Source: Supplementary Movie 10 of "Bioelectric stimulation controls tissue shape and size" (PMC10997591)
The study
The authors grow hollow, lumen-containing epithelial tissues in a basement membrane gel, apply a direct-current electric field in a perfused bioreactor, and film how the tissues respond. The main model is the MDCK (canine kidney) cyst: a single layer of cells around a fluid-filled lumen, grown for 96 h from a single cell.

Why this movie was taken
To follow individual cells within one cyst during stimulation, and to compare their paths with a computed map of the electric field around a sphere. It is a 40x confocal movie. Nuclei (grey) are stained with Hoechst 33342; no drug treatment is mentioned. "Field -->" marks stimulation, with the anode at left and the cathode at right. The paper's standard field is about 7.5 V/cm, but the strength is not stated for this movie. Coloured lines are nuclear tracks made with TrackMate, coloured by time from blue (t = 0) to red (t = 100). Single panel, 10 min per frame, 0 to 100 min. The printed scale bar reads 50 µm (the supplementary legend says 20 µm).

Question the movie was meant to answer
What do individual nuclei do while the field is on, and does it depend on their position around the cyst?

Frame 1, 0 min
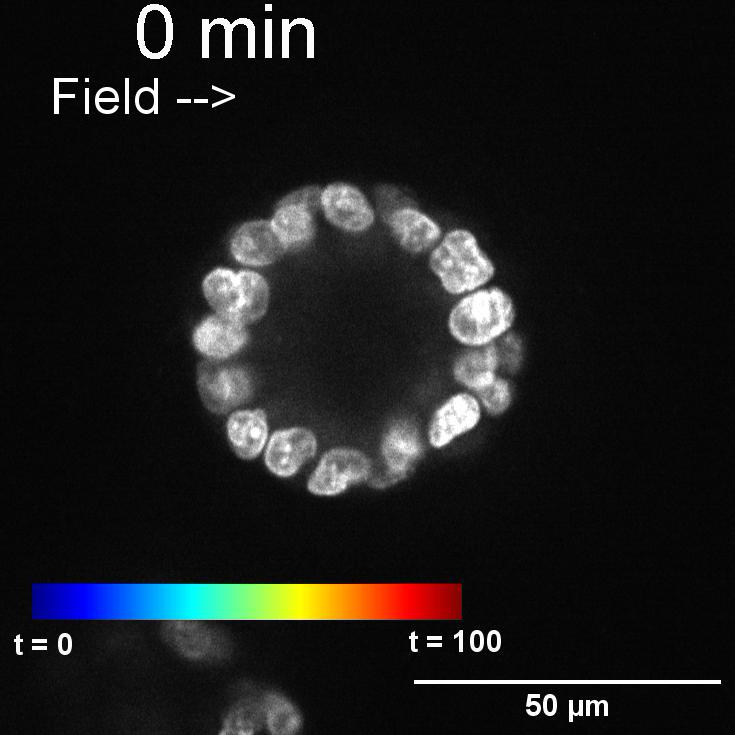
The MDCK cyst is a closed epithelial shell, one cell thick, around a fluid-filled lumen. In such cysts the apical membranes face the lumen, the basal surfaces grip the surrounding matrix, and tight junctions seal the cells together, so ion transport can draw water inward and hold the lumen open under pressure. Hoechst shows only DNA here, so polarity, junctions and pressure are inferred. The section fits that architecture: roughly twenty nuclei form a single ring around a dark, nucleus-free lumen, and overlapping or dim nuclei probably belong to neighbours slightly above or below the focal plane. Nuclei of about 9 µm, by the printed bar, are realistic for MDCK, which favours 50 µm over the legend's 20 µm.

Because a sealed shell resists current, the field should bend around it, running strongest along the flanks and weakest along the surface at the poles facing anode and cathode. MDCK monolayers are known to migrate toward the cathode, so the test is whether cells in a closed shell do likewise, and whether their position matters.

For now the cyst is nearly round, with nuclei spread around its whole circumference and no clear bias toward either electrode. No mitotic figure is evident. With no tracks yet, this is the baseline, and motion cannot be judged.

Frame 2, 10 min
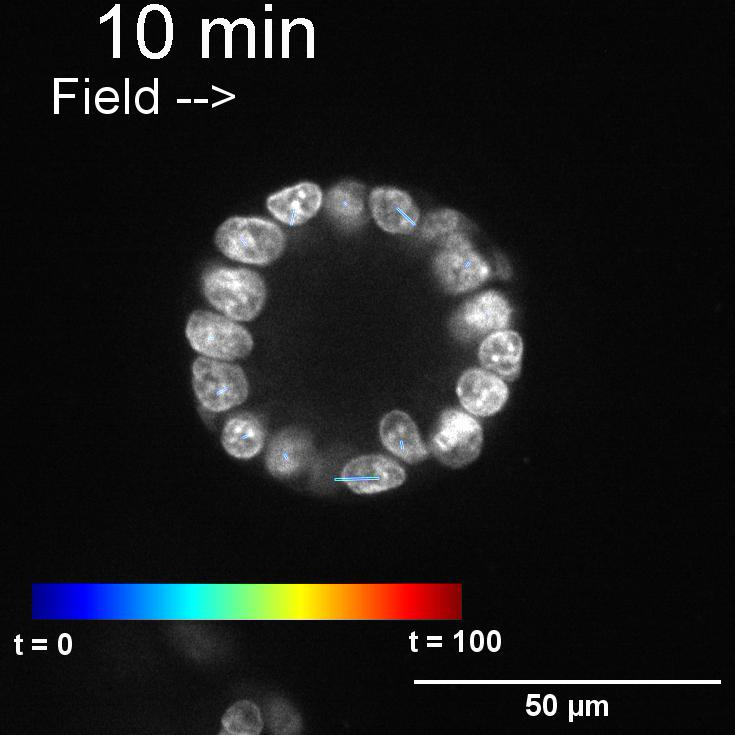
The shell has not yet begun an obvious collective move toward the cathode. Most tracked nuclei have shifted only about 1-3 µm in mixed directions, and those facing the anode almost hold their places. The ring stays closed and nearly round around an open lumen, so lumen volume and junctional sealing are probably little changed.

The two longest tracks, about 7 µm and 4 µm, lie on opposite flanks and run roughly along the wall, where the field should be strongest. Read from the nuclear positions, however, the longer would point toward the cathode and the other toward the anode. Both are weak evidence, because several nuclei have sharpened or blurred as the sampled plane changed, so a neighbour may have been linked as the same cell. Some cells may also be sliding through the plane around the sphere.

A lag is plausible: cells probably need minutes to sense the field, polarise Rac- and PI3K-driven protrusions, and coordinate through their junctions. None of that is visible with Hoechst.

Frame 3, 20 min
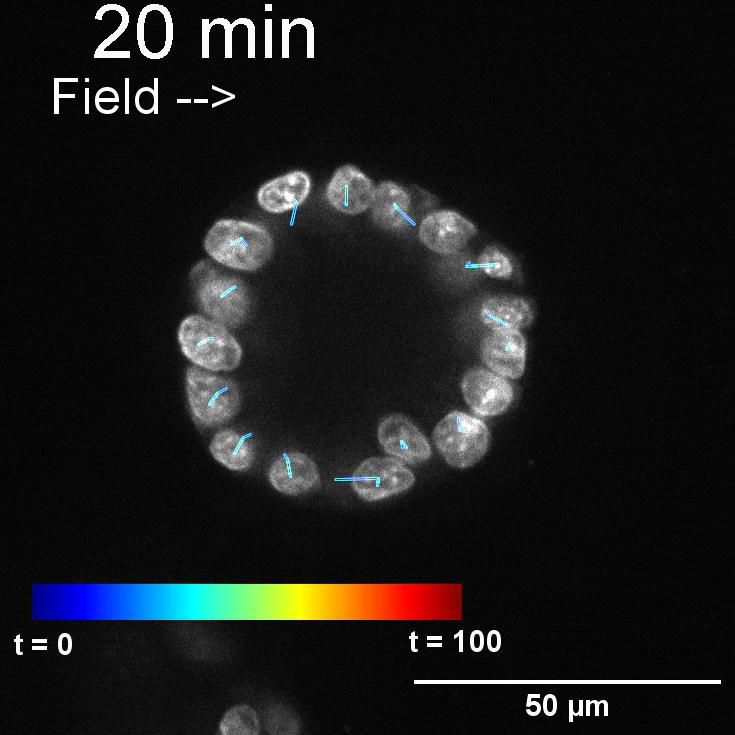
The cyst now appears to be inflating rather than migrating. Nuclei around most of the wall step outward by roughly 2-3 µm, including anode-facing cells that move toward the anode, opposite to cathode-directed migration. The shell widens by about 5% along the field and 7% across it while the wall stays closed around a larger lumen. Cells facing the cathode on the lower side move least, so the expansion is uneven.

Ion transport, perhaps altered by the field, is probably drawing water into the sealed lumen, raising pressure and pushing the cells outward passively; in MDCK cysts, CFTR-dependent secretion is known to move fluid into the lumen (PMC3594167). Hoechst cannot show ions, water or pressure. A focal shift is unlikely to explain the growth, because the neighbouring nuclei outside the cyst stay equally sharp over this interval. Individual cyst nuclei that changed focus probably moved with the swelling wall.

The two long early tracks did not continue along the wall: one now takes a short outward step and the other barely advances, weakening their reading as migration. The new 5 µm cathode-directed jump ends on a smaller, different-looking nucleus, possibly a mislinked neighbour.

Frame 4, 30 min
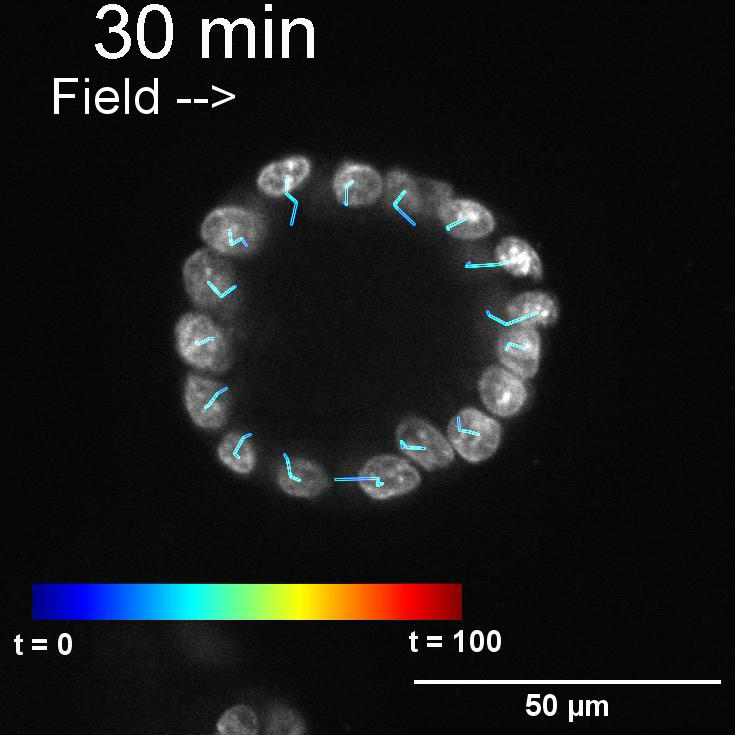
The cyst now lengthens along the field axis, led by its cathode-facing cells. Nuclei on that side advance about 2.5-4 µm toward the cathode, while the anode-facing wall keeps creeping outward by only about 1-2 µm. The shell widens by roughly 7% along the field but only about 2% across it, so even inflation no longer fits. Stage drift is unlikely, because the opposite walls separate and the neighbouring nuclei below barely shift.

A cathode-directed component has therefore probably joined the expansion, softening the earlier "inflating rather than migrating". The best hint is the inner nucleus on the lower flank: it slides about 3.5 µm toward the cathode while hardly moving outward, and its neighbours along that flank shift about 1 µm the same way.

Active, field-polarised crawling on the basal side could cause this. So could lumen pressure stretching a more yielding cathode-facing wall; nuclei alone cannot separate them. The closed ring suggests that the junctions still hold.

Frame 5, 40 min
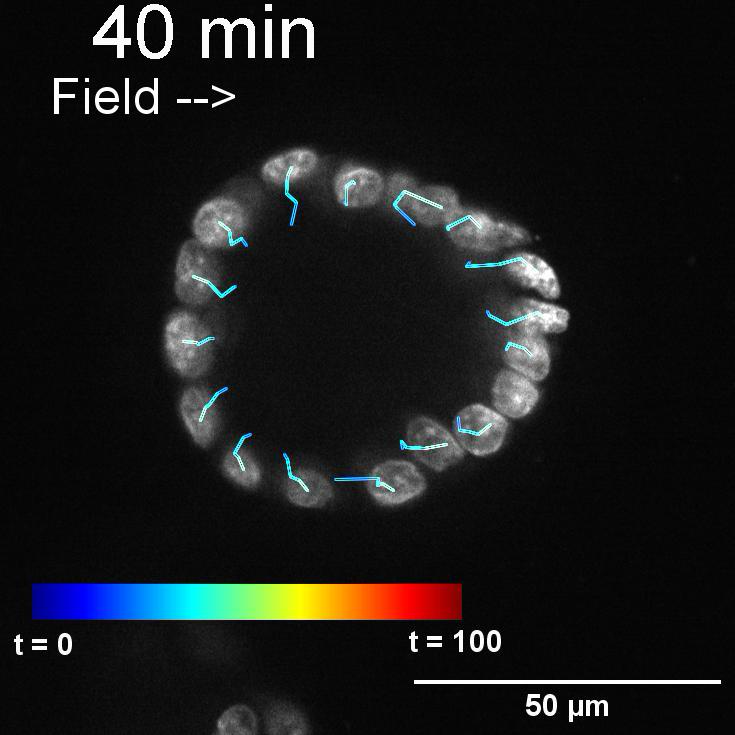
The cyst keeps inflating, but its cells now behave differently by position, the clearest sign so far of a field-directed response. The shell widens by about 5-6% along the field and 3-4% across it. Anode-facing nuclei still ride outward by about 2 µm, against the cathodal direction, which fits passive stretching by lumen pressure. Several flank nuclei instead gain a cathodal component along the wall, by about 1-3 µm, and near the cathode pole upper nuclei move down as a lower neighbour moves up, so cells converge there.

Three upper cathode-side nuclei also become elongated or pointed, and the shell tapers toward the cathode. Probably crawling cells are pulling or squeezing their nuclei as they crowd toward the pole. Their bright, mottled chromatin might instead signal stress or early death, and the dark cleft between two of them need not be a broken junction.

The upper-flank 6 µm jump ends on a dim nucleus already present at 30 min, so it is probably a mislink.

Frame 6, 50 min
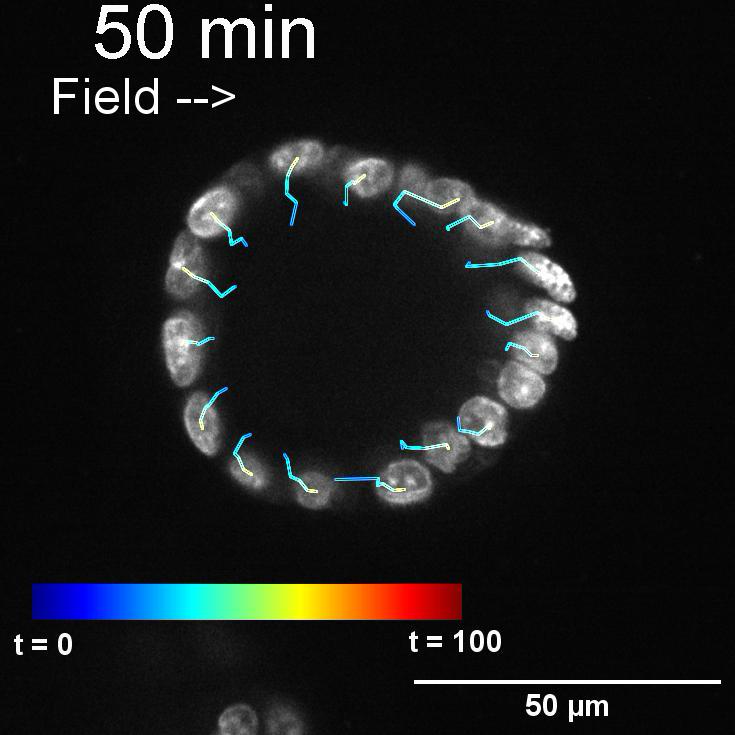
The cyst's two flanks now move in concert, which strengthens the case for a collective, position-dependent response. Upper-flank nuclei advance about 1-3 µm toward the cathode while still rising outward. Most lower-flank nuclei gain about 1-2 µm in the same direction with little outward motion, as field-guided crawling would predict.

Inflation continues but slows to about 3-4% in each dimension, and the anode-facing edge shifts only about 0.5 µm. There the central nucleus lengthens along the wall and its neighbours step away to either side, so this part of the shell is probably being stretched by lumen pressure, by cells leaving toward the flanks, or by both.

At the cathode side, the pointed nuclei extend about 1-3 µm farther, and dark holes now stand out in their bright chromatin. Crowding or traction could deform them, but the holes keep stress or early death possible. The closed nuclear ring shows no cell loss.

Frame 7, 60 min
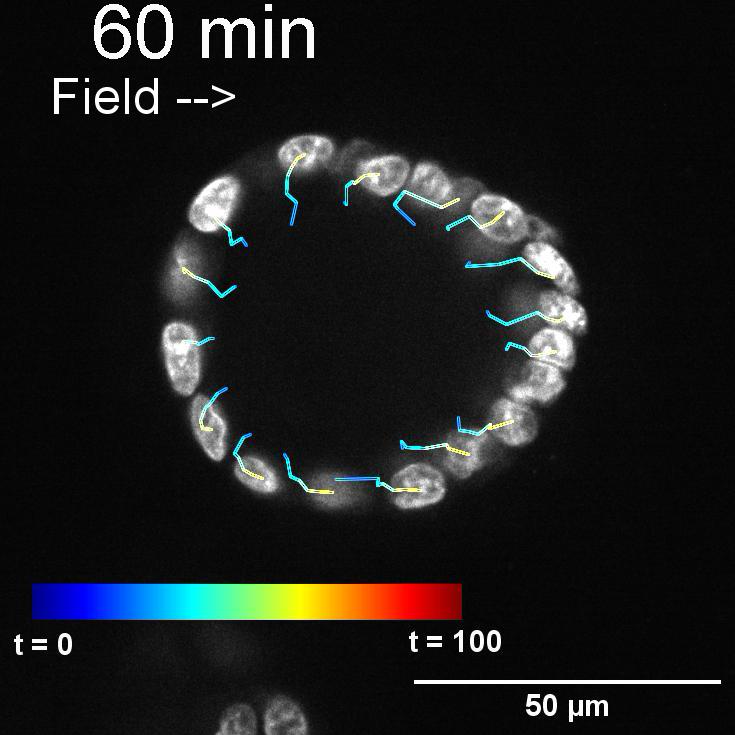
The cyst's cells now behave more like a guided sheet than an inflating bag. Both flanks speed up toward the cathode while expansion slows to about 3% along the field and 2% across it. Most lower-flank nuclei advance about 2-4 µm, mainly along the wall, and several upper-flank nuclei about 1.5-2.5 µm. The neighbouring nuclei outside the cyst barely shift, so drift cannot explain this.

The response also reaches the anode side: its outer edge stays put, while the central and lower nuclei slip about 1-2 µm along the wall toward the lower flank. Junctional pulling by departing neighbours, or the cells' own basal crawling, could produce that; pressure alone should push them outward.

At the cathode side, two bright, pointed nuclei become blunter, while the uppermost one dims. Changing traction or crowding may be relaxing them, though a refocused neighbouring nucleus shows that the sampled plane also changed. Without fragmentation or extrusion, the earlier early-death reading weakens, although their chromatin stays mottled.

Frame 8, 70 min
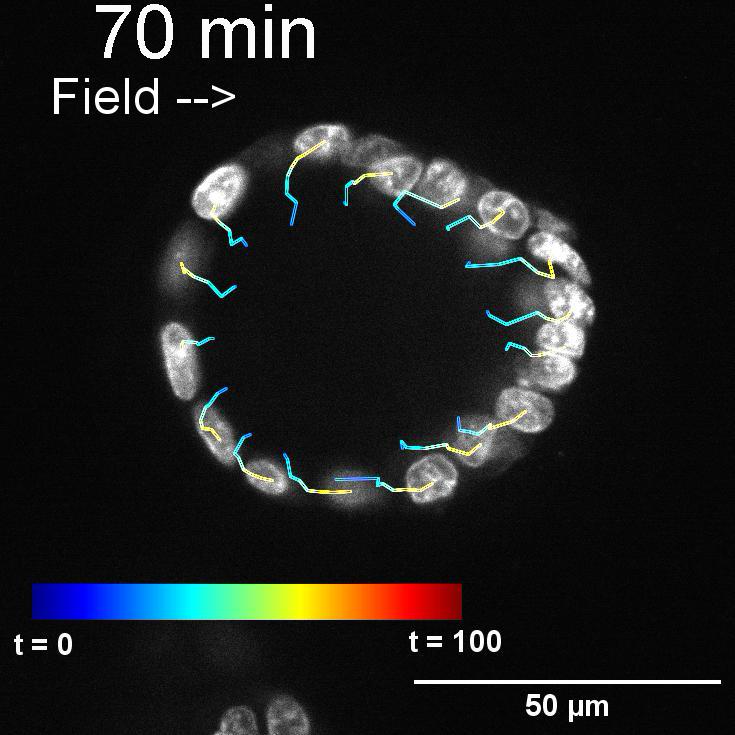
The cyst's cells now pack toward the cathode while the anode side thins out. Upper-flank nuclei far from the cathode advance about 2-2.5 µm along the wall, but the one nearest the pole gains under 1 µm. Lower-flank nuclei advance about 2-2.5 µm, and those near the cathode bend up around the wall, carrying the pole's nuclei 1-2 µm with them. The two streams probably meet there: neighbouring nuclei press together, and the middle of the three pointed nuclei bends into a crescent, as expected of a cell squeezed or pulled by its neighbours. The uppermost pointed nucleus remains only as a dim shape on the crescent's outer side, probably partly out of the plane.

At the anode side the central nucleus stays nearly still, while cells on either side move apart along the wall, widening the spacing by about 2 µm. Junctions probably let them spread without breaking the shell.

Expansion remains slow, about 3% along the field and 1% across it, so pressure alone cannot explain these paths. One pole track ends between two nuclei and is unreliable.

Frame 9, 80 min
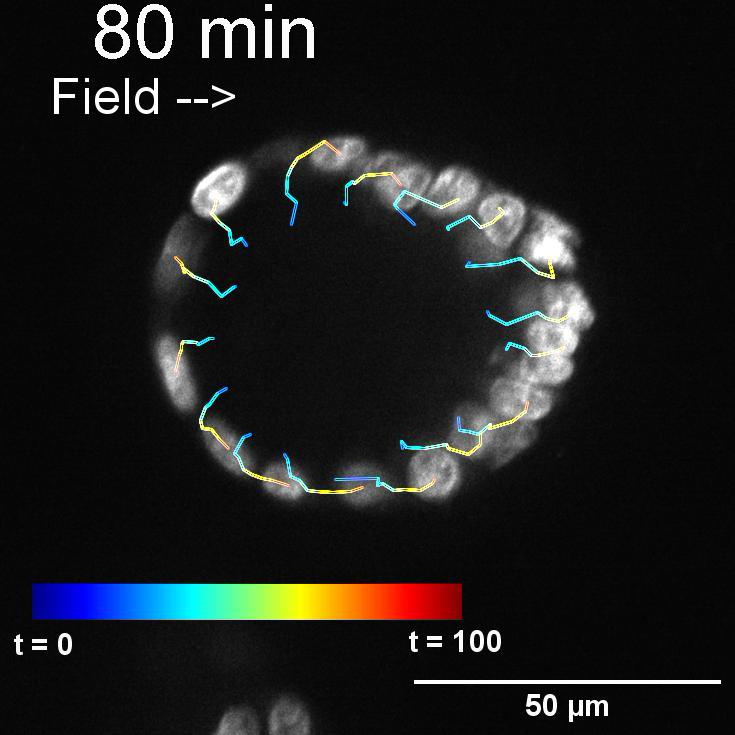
The cyst has stopped inflating as a whole, yet its cells keep streaming, so the guided motion now stands apart from pressure. The shell gains only about 1% along the field and narrows about 2% across it, because the upper flank dips while its nuclei advance about 2-3 µm toward the cathode. Most lower-flank nuclei advance about 2-3 µm, though those nearest the cathode slow.

The anode-side central nucleus now joins the lower stream by about 2 µm as its upper neighbour moves the other way. That widens the gap between them, so the two streams now split above the central cell.

Near the cathode, some upper nuclei stand taller across the wall and lower ones overlap, as expected if crowding makes cells columnar. The crescent nucleus now merges with the dim nucleus on its outer side into a broad mass with a very bright core. Overlap is the simplest reading; recoil from its neighbour, or chromatin condensation before division or death, is also possible. General blurring shows the focus shifted, which may explain part of the narrowing and overlap. Several cathode-side tracks have stalled, possibly from lost linking.

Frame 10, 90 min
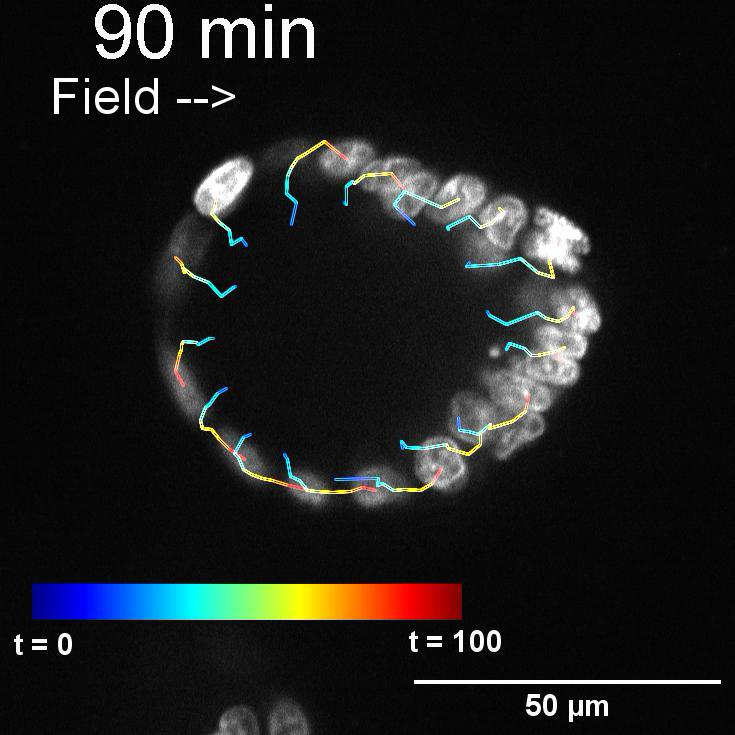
The cells keep streaming into the cathode side while the shell's overall size barely changes, further separating migration from inflation. Lower-flank nuclei advance about 2-3 µm along the wall, and those farther back on the upper flank about 1.5-2 µm, but the upper nucleus beside the bright mass gains only about 0.5 µm, as if queued behind crowded neighbours. The pole advances just 1 µm. At the anode side, the central nucleus slips another 2.5 µm toward the lower flank while the upper one edges the opposite way, so the wall there is sparsely nucleated and probably stretched thin.

The bright mass beside the upper stream is now larger and sharply lobed, covering nearly twice the area of the crescent at 70 min. The dim outer nucleus has sharpened and brightened within it, so the mass is probably two overlapping nuclei rather than one that has condensed. Clumped chromatin in either could still mean mitotic entry, early death or severe deformation; no metaphase plate or separated chromosome sets are visible. A small DNA-positive speck sharpens in the lumen near the cathode pole, possibly a shed fragment, which modestly revives cell death without identifying its source.

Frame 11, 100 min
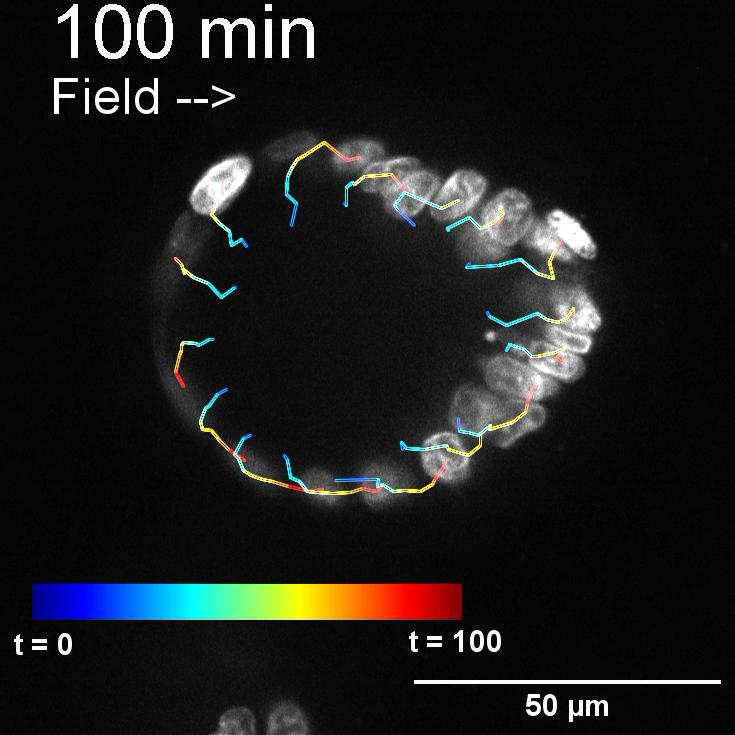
The streams are slowing as the cathode side fills. Some rear flank nuclei still gain about 2 µm along the wall, but most nearer the cathode advance 1 µm or less. Anode-facing nuclei barely move, yet the central one is now a faint sliver about 3 µm thick, probably flattened in a stretched wall or leaving the plane. Near the pole, nuclei appear as narrow slabs stacked side by side, as expected if incoming neighbours squeeze cells into taller columns, although refocusing also sharpens them. The shell stays closed and its size is nearly unchanged.

The lobed mass resolves into two nuclei: a very bright bar, about 10 by 4 µm, along the outer wall, and a dimmer one on its luminal side. The bar lies where the dim outer nucleus had been, so it need not be the former crescent. A metaphase plate is possible but would be unusual in this orientation for in-plane division; pyknosis or compression fits as well. The luminal speck shifts about 3 µm, suggesting loose debris.

Overall, inflation led, then flank cells migrated cathodally along the wall. The anode pole instead moved out about 5 µm, while the cathode pole advanced about 12 µm, so not both poles lagged. This movie has no field-off period, so it cannot show causation alone.

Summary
The MDCK cyst is a sealed, one-cell-thick epithelium around a fluid-filled lumen, so pressure, junctions and crawling can all move its cells. It began nearly round at 0 min, about 55 µm along the field and 52 µm across. Its outline grew about 10% in area per 10 min from 10 to 30 min, then ever more slowly, and stopped growing by 80 min. Even anode-facing nuclei moved outward until 50 min, probably because ion transport drew water into the lumen; neighbouring nuclei stayed in focus from 10 to 50 min, so a focal shift explains little. A cathodal component appeared by 30-40 min, overlapping the inflation. By 50-60 min both flanks streamed along the wall toward the cathode, and they kept streaming after expansion ended. Cells packed together at the cathode side, where nuclei stood as narrow slabs by 100 min, while anode-facing nuclei became sparse and flattened. The ring ended closed and tapered, about 74 by 62 µm. Basal crawling coupled through junctions is the likely cause, but Hoechst shows neither protrusions, junctions nor pressure. A membrane-labelled cyst (Supplementary Movie 2) shows the matching shape: a thin anode wall and tall cathode-side cells.

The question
Partly answered. Nuclei do behave differently by position. Flank nuclei follow the wall toward the cathode, and the longest paths net roughly 15 µm, including early outward motion (50, 80 and 100 min). Anode-facing nuclei first move outward against that direction (20-50 min), then slip mostly along the wall toward a flank (80-100 min). The cathode pole advances about 12 µm, mostly by 70 min, then slows as cells crowd. Flank paths fit a field wrapping around the cyst, but the cathode pole's advance mixes inflation, incoming cells and perhaps crawling, so weak response at both poles is not shown. Some links are wrong or stop, and one plane misses three-dimensional paths. This movie has no control, but others in the paper do: one cyst grew only about 3% in area during a field-off hour, then about doubled over 3 h of field (Movie 3); in another, the packed side switched when the field reversed (Movie 7). Position dependence is clear and field dependence is well supported; control by local field strength is not.

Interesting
1. Inflation leads streaming here, but the two look separable. Streaming outlasts inflation in this cyst, and in Supplementary Movie 8 cells pack toward the cathode within about 30-45 min with little size change. Migration is therefore unlikely to need prior inflation. With the PI3K inhibitor LY294002 the cells pack toward the anode instead (Movie 12), favouring active guidance over passive flow. Moderate confidence. Test with z-stacks of lumen volume, and CFTR or Na/K-ATPase inhibitors during tracking.

2. Chromatin changes near the cathode pole. Nuclei there become pointed, bright and mottled (50 min). A crescent nucleus and its dim outer neighbour merge into one bright mass (80-90 min), which separates into a bright bar and a dimmer nucleus by 100 min; a DNA-positive speck also appears in the lumen. Overlap and compression explain much of this, but mitosis or pyknosis remains possible. Identity of the bar is uncertain. Test with H2B-GFP, phospho-histone H3 and a live caspase reporter.

3. Streams split above the central anode-side cell, not at it. An upper anode-side nucleus stays behind, elongated and bright from 60 min, as neighbours separate. The split could mark the true field minimum, a tilted cyst, or unequal pulling by the flanks. Low to moderate confidence, from one cyst. Test with three-dimensional tracking, field reversal, and E-cadherin or myosin perturbation.

